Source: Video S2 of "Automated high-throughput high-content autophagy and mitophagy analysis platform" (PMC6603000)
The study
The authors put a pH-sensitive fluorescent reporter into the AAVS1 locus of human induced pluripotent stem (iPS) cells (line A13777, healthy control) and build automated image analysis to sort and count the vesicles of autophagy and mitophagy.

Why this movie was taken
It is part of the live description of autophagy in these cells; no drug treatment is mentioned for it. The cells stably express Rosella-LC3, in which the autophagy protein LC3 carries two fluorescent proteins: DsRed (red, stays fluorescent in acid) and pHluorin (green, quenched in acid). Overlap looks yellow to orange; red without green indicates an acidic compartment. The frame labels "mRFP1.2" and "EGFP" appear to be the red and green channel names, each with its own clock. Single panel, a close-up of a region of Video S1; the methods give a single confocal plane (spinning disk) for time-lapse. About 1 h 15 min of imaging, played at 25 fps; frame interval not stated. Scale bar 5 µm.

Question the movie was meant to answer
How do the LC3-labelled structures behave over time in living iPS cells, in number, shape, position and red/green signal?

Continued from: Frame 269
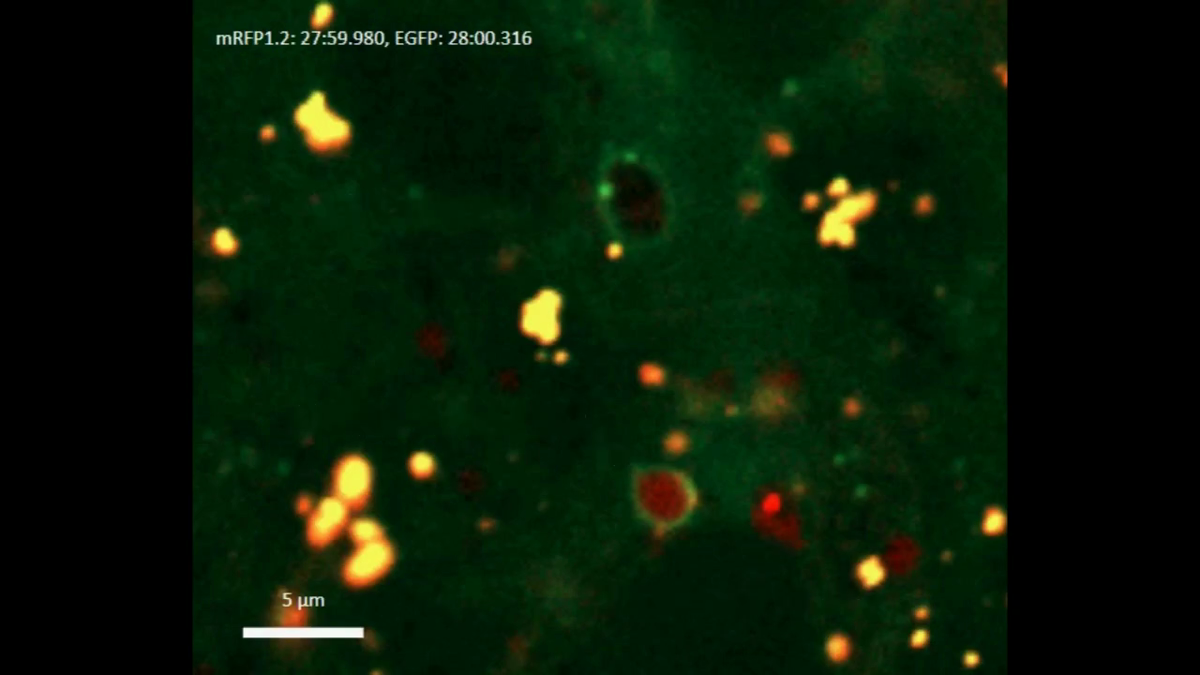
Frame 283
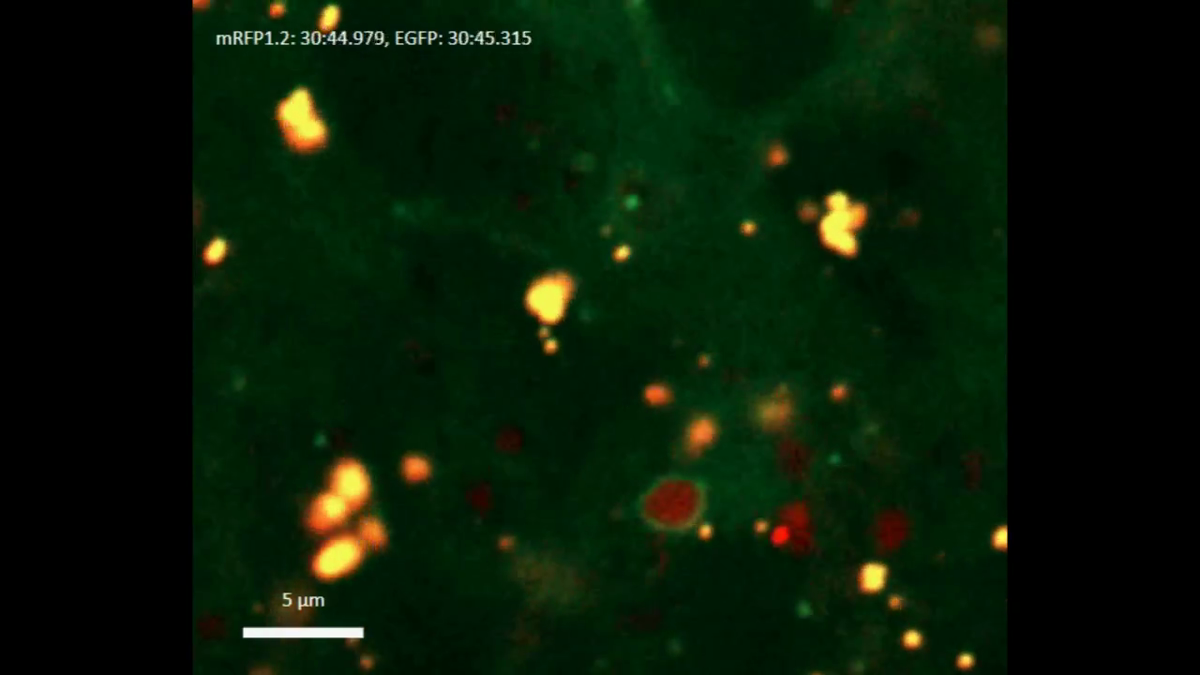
The cell keeps its early autolysosome at the same stage for nearly three minutes: its lumen stays DsRed-rich while the rim keeps pHluorin and becomes a more even ring. Acidification of the lumen therefore does not strip LC3 from the outer face within this time; in other mammalian cells such removal is attributed to ATG4 proteases, mainly ATG4D (PMC8408152). A small mixed-signal body appears at the rim and ends beside it, without visible fusion.

In the late autolysosome, the bright DsRed spot shifts around its dimmer partner but never leaves it, favouring a dense body inside one compartment or a tethered pair.

The pHluorin-rimmed vacuole fades between 28:15 and 29:00 and has not returned by 30:45, longer than its earlier dips. It probably left the plane, though collapse is possible; no DsRed-rich successor appears there.

A round body beside the large cluster flickers: its pHluorin drops and partly recovers several times, and once DsRed falls with it. Its DsRed is otherwise at the display limit, so movement in depth explains the DsRed-richer look better than acidification.

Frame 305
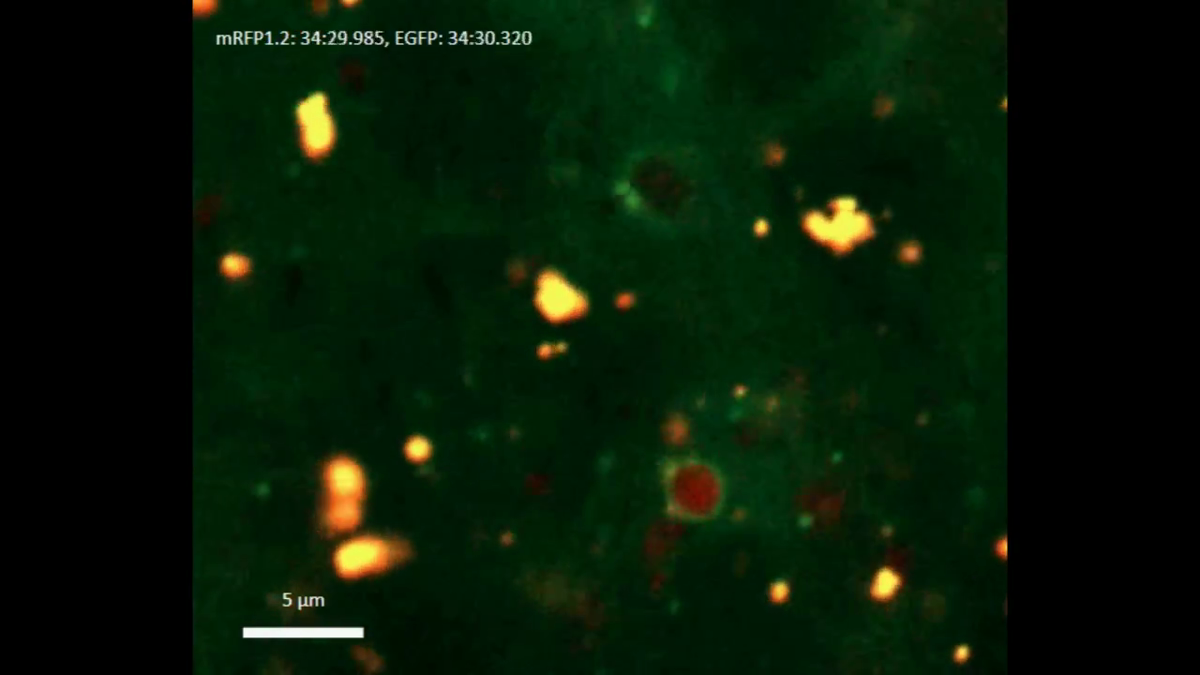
The cell deforms its early autolysosome without erasing its acidic lumen. The oval body stretches into a lens by 32:45, with a mixed-signal punctum at one tip, and by 33:30 carries drawn-out pHluorin-rich points at its ends. A dim DsRed-dominant body then approaches from the side of the late autolysosome and meets its lower edge at 34:15, with a small mixed-signal spot at the contact. By 34:30 the early autolysosome has rounded again, its DsRed-rich lumen still inside a pHluorin rim, so this contact did not end in visible fusion. Pulling by motors, a docked vesicle or a short membrane tubule could explain the points; tubule release is not shown.

The late autolysosome's bright DsRed spot sits about 3 µm higher at 31:30, still against dimmer material, then dims and leaves that material behind by 31:45. Transport and movement in depth both fit, so its tether to the partner is not necessarily permanent.

The dark, pHluorin-edged vacuole reappears by 31:45 and is clearer by 34:15, making collapse less likely. Its rim is patchy and its faintly DsRed interior remains ambiguous. The round body beside the large cluster regains pHluorin by 32:00 and stays bright, as expected of focus rather than lasting acidification.

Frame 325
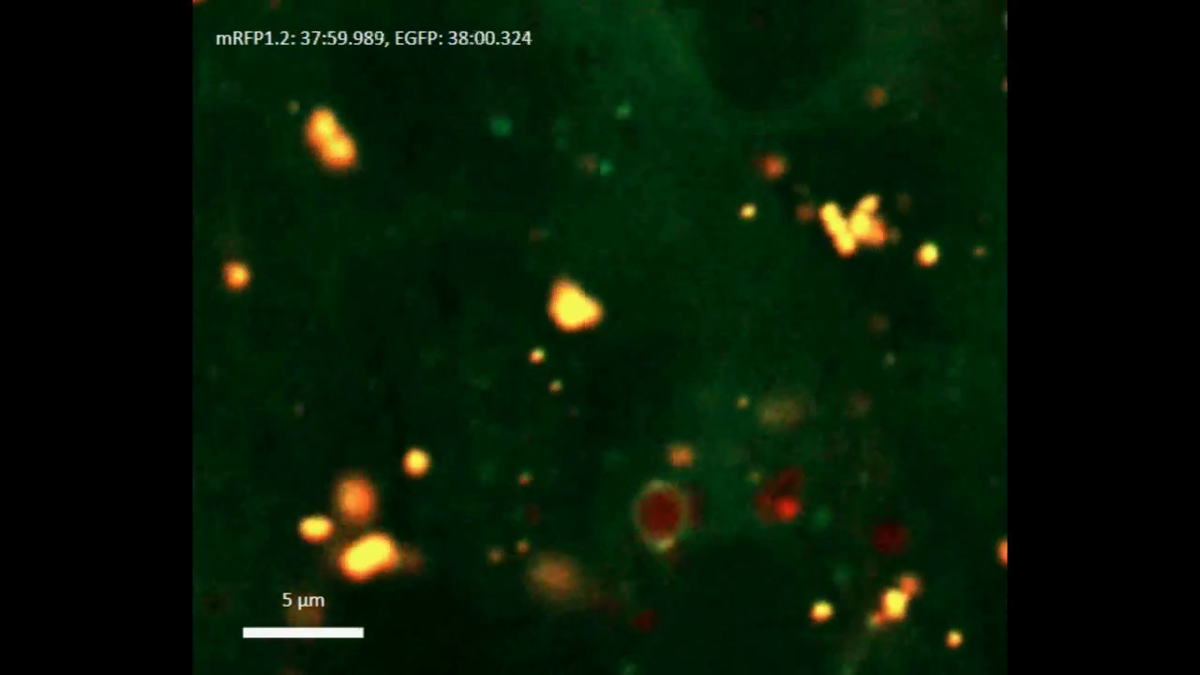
The cell keeps its early autolysosome as a DsRed-rich lumen inside a pHluorin rim, now for nearly 12 minutes, so this state is long-lived rather than a brief step. The compartment is drawn out at 35:45 and rounds up by 36:15. A mixed-signal body presses on its upper edge at 36:30 to 37:00, then lies clear of it by 38:00, so it probably docked or overlapped without fusing.

The late autolysosome's bright DsRed spot is seen again beside its dimmer partner at 36:30, 37:15 and 38:00, and is weak between these times. Its earlier loss was therefore probably movement in depth, which restores the tethered-pair or single-compartment reading.

In the lower-left cluster, the small lobe wedged between two larger bodies shifts about 1.5 µm within 30 seconds and stands alone, consistent with release from tethering and motor transport. The right-hand cluster opens into a V of elongated members, again without merging.

The pHluorin-edged vacuole is clear at 35:30 and lost by 36:15 while a dark, probably nuclear area becomes clearer above, so shifting cells or focus could explain its loss.

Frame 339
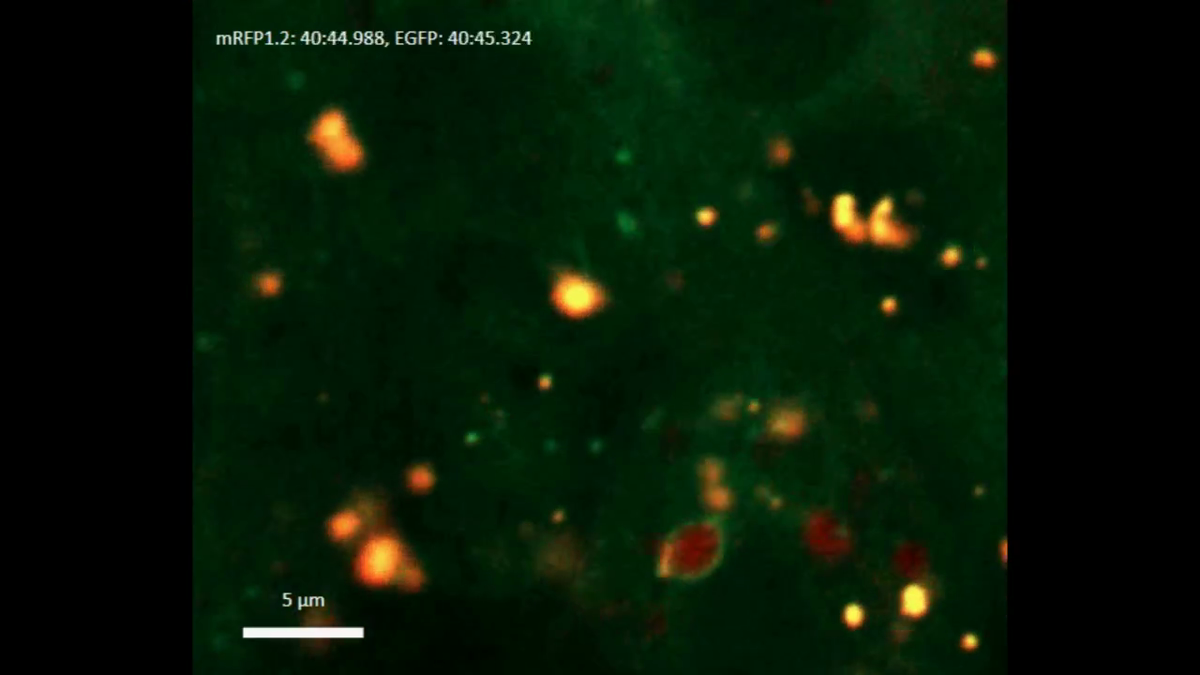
The cell keeps its early autolysosome acidic and LC3-rimmed, now for more than 14 minutes, while reshaping it again. It is almost round at 39:30, then becomes a tilted oval with a pHluorin-rich point at one end, probably a docked vesicle or a drawn-out membrane. Two mixed-signal bodies line up above its rim without visible quenching. It shifts about 2 µm together with the late autolysosome and other bodies beside the same nucleus, while bodies in neighbouring areas hardly move, so that cell or its perinuclear cytoplasm probably shifts as a whole.

The late autolysosome's bright DsRed spot appears as two at 39:00, then gives way to a single dimmer, more even body by 40:15. The dense contents may have merged or spread, but the earlier loss and return makes movement in depth just as plausible. The pHluorin-edged vacuole comes back at 40:00 to 40:15 and is lost again by 40:45, as a compartment crossing the plane would be.

The right-hand V parts into two bodies by 39:00 and they stay apart, consistent with tethering rather than fusion. The lower-left cluster and its round neighbour dim together while the cytosolic pHluorin beneath them falls to under half, which suggests that cells there are leaving the plane or drawing back more than simultaneous acidification.

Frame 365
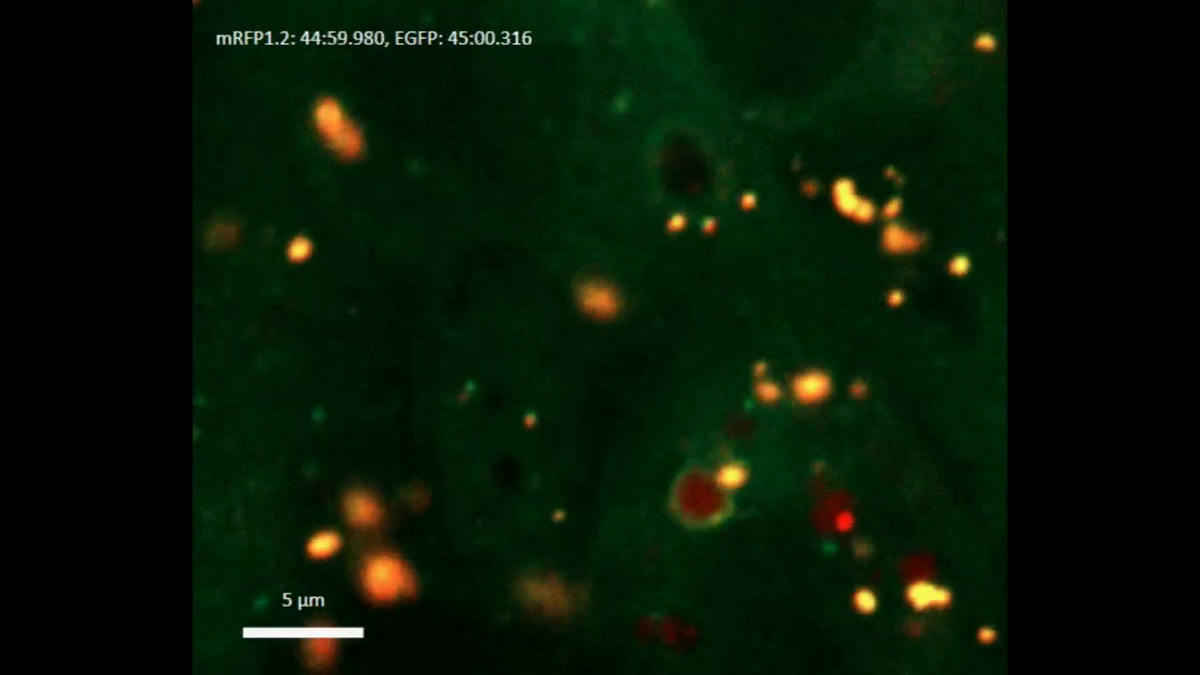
The cells begin to show their borders: narrow strips almost free of reporter darken around an elongated cell and around the cell that holds the autolysosomes. Either the cells draw apart or the plane nears the colony's domed surface, where only rounded cell tops remain; the blurring of several large bodies favours some change in depth.

A mixed-signal body brightens above the early autolysosome at 41:00, touches it from about 41:15 and still presses on its upper edge at 45:00 with pHluorin intact. That suggests tethering more than fusion, though overlap in depth is possible. The autolysosome narrows around 43:30 and is round again by 45:00, its DsRed-rich lumen and pHluorin rim surviving.

The late autolysosome's bright DsRed spot is back by 42:15 and stays with its dimmer partner, so my idea that its contents had merged or spread looks unlikely. Below the early autolysosome, a DsRed-dominant pair becomes clearer, probably acidic compartments entering the plane.

The large mid-field body dims in both signals after 42:15, fitting defocus better than acidification. Above it, the dark vacuole emerges again by 44:15 near its earlier position, with a patchy pHluorin rim about 1.4 times the cytosol, so it is probably the same LC3-edged compartment returning.

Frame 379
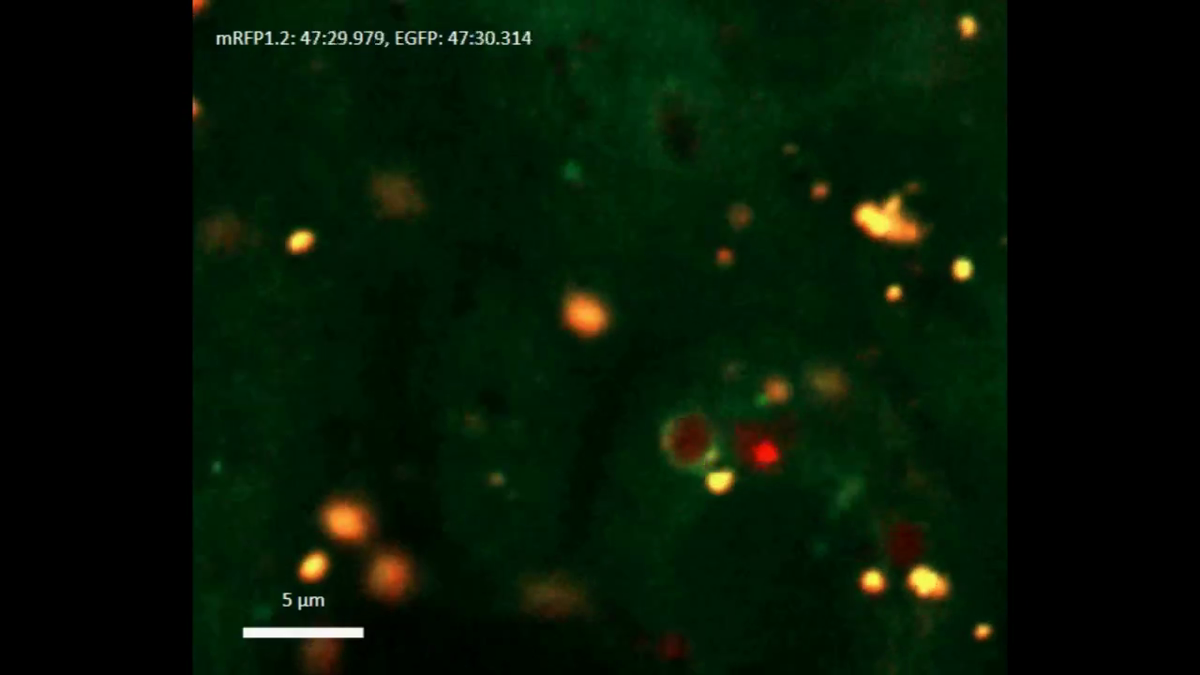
The cell brings its early and late autolysosomes together: their separation falls from nearly 6 to about 3 µm. Both move away from the nucleus by at least 2 µm, as the cytoplasm around them may do, but the late one also travels sideways toward the early one, so microtubule transport probably contributes. The mixed-signal body stays at the early autolysosome while moving from its upper edge to its lower side, which strengthens the tethering reading. At 47:00 the late autolysosome's dim part stretches to touch this body, then parts by 47:30 with pHluorin unquenched: contact without visible acid transfer.

A pHluorin-rich structure appears at 45:30, lies between the mixed body and late autolysosome at 46:15, and is lost by 47:00. It may be a mobile phagophore, but its fate is unseen. The early autolysosome draws out a pHluorin-edged point, then rounds up.

The mid-field body dims and recovers in both signals, supporting defocus. The right-hand V regroups into one outline, so its separation was reversible; fusion is unproven. The dark gaps around the cells deepen, so borders that were hidden in a continuous sheet now stand out.

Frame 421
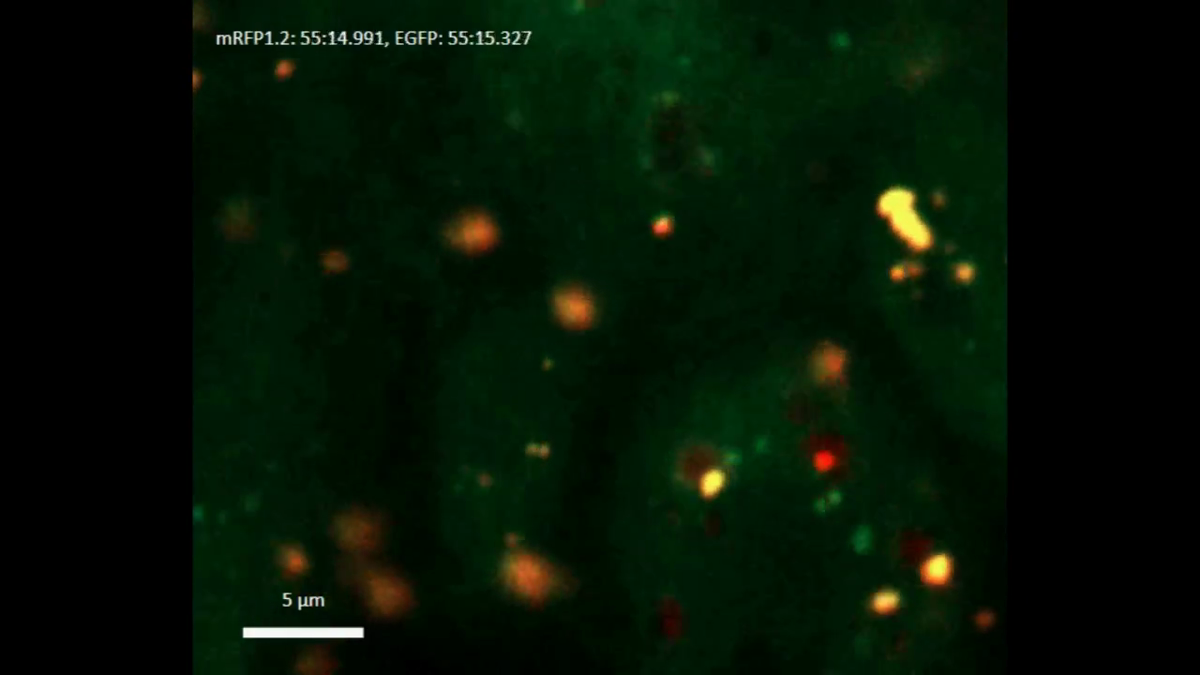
The cells now look separated: dark gaps of about 1 to 2 µm surround the elongated cell and the cell with the autolysosomes, with signal about half that of the neighbouring cytoplasm. Drawing apart and a plane nearer the cell tops both fit.

Inside, the two autolysosomes meet without lasting fusion. At 48:45 the late one's dim DsRed part reaches the early one; by 55:15 they lie about 5 µm apart. The early autolysosome fades abruptly by 51:45, then partly regains DsRed with a weak pHluorin rim. Defocus fits best, though LC3 loss is possible. Its mixed-signal partner keeps pHluorin after about 14 minutes beside it, arguing for tethering.

Above the late autolysosome, two mixed-signal bodies give way to one by about 49:00, which touches it at 51:15 and is dimmer and DsRed-richer by 54:00. Fusion and acid delivery are plausible, but other bodies dim too.

The right-hand cluster becomes a smooth rod by 51:45 and holds for over three minutes, a better fusion candidate than the earlier arc, though saturation may hide borders.

pHluorin-rich puncta gather beside the late autolysosome from about 52:00, probably young LC3 structures. The upper dark vacuole keeps a patchy pHluorin rim with puncta on it.

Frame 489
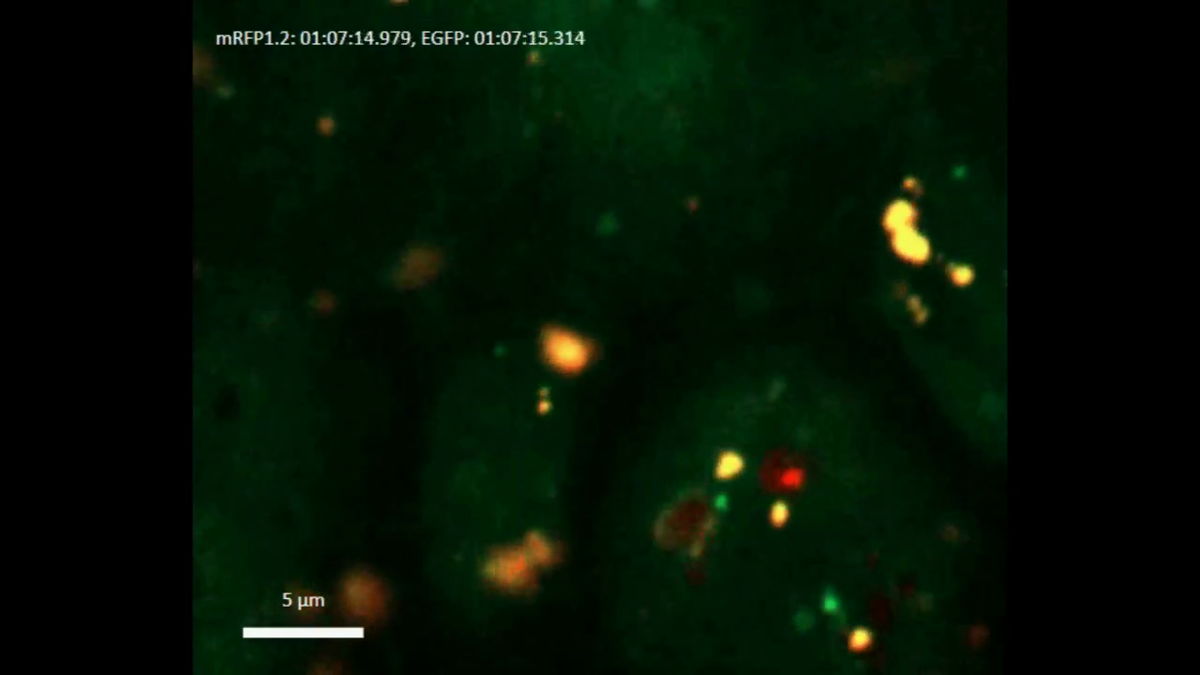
The cell lets its early autolysosome and the mixed-signal body part, then meet again, with neither converted. They touch until about 60:15, separate by 61:00, touch again at 61:30 and 64:45, and end about 3 µm apart. The body's pHluorin stays bright, so their long association was reversible tethering or crowding. The autolysosome regains its DsRed-rich lumen and pHluorin rim by 58:00, so its earlier fading was defocus, not LC3 loss; its lumen nevertheless carries only about half the DsRed it had on first appearing, through bleaching, depth or loss of contents. It later draws out a pHluorin-edged tail and becomes a tilted oval; a pHluorin-rich punctum beside it may be a young LC3 structure.

Mixed-signal bodies, possibly one orbiting vesicle, appear above, beside and then below the late autolysosome without visible quenching. The DsRed-richer body above it fades in both signals, weakening my suggestion of acid delivery.

The right-hand rod holds until about 61:15, then pinches into two clear lobes by 67:15. That makes full fusion less likely, though a narrow membrane connection remains possible.

The gaps between cells widen further, so neighbours that filled the field at first now stand as separate rounded outlines.

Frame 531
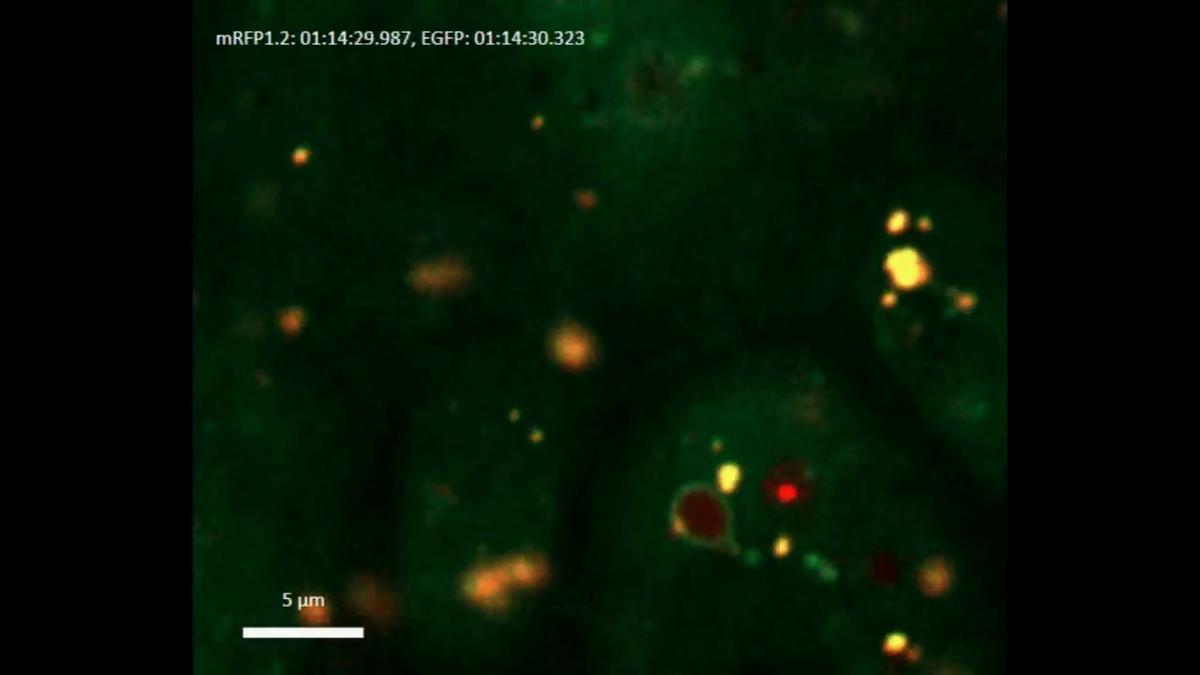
The cell ends the sequence with its early autolysosome still holding a DsRed-rich lumen inside a pHluorin rim, apparently the same compartment for about 48 minutes, apart from several minutes when it was barely visible; whatever limits loss of outer LC3, it is slow here. Its lumen keeps about half its original DsRed, which bleaching, depth or digestion could each explain. It rounds into an even ring by 69:45, narrows by 72:15 and rounds again, as a soft membrane would. The neighbouring pHluorin-rich punctum appears to travel from its upper side round to its lower edge, and by 74:30 a thin drawn-out tail points at it. A tether or membrane tubule is plausible, but no transfer or scission is shown. The mixed-signal body touches the rim at 67:30 and again from 72:15, still unquenched.

The late autolysosome's bright spot shifts within its dimmer body, favouring dense content in one compartment. At right, the waisted former rod comes apart between 69:45 and 70:15 into a small upper and a larger lower body, so its members had not fully fused.

In these 75 minutes no clearly tracked vesicle converts lastingly from neutral to acidic; the movie shows lasting states and reversible contacts.

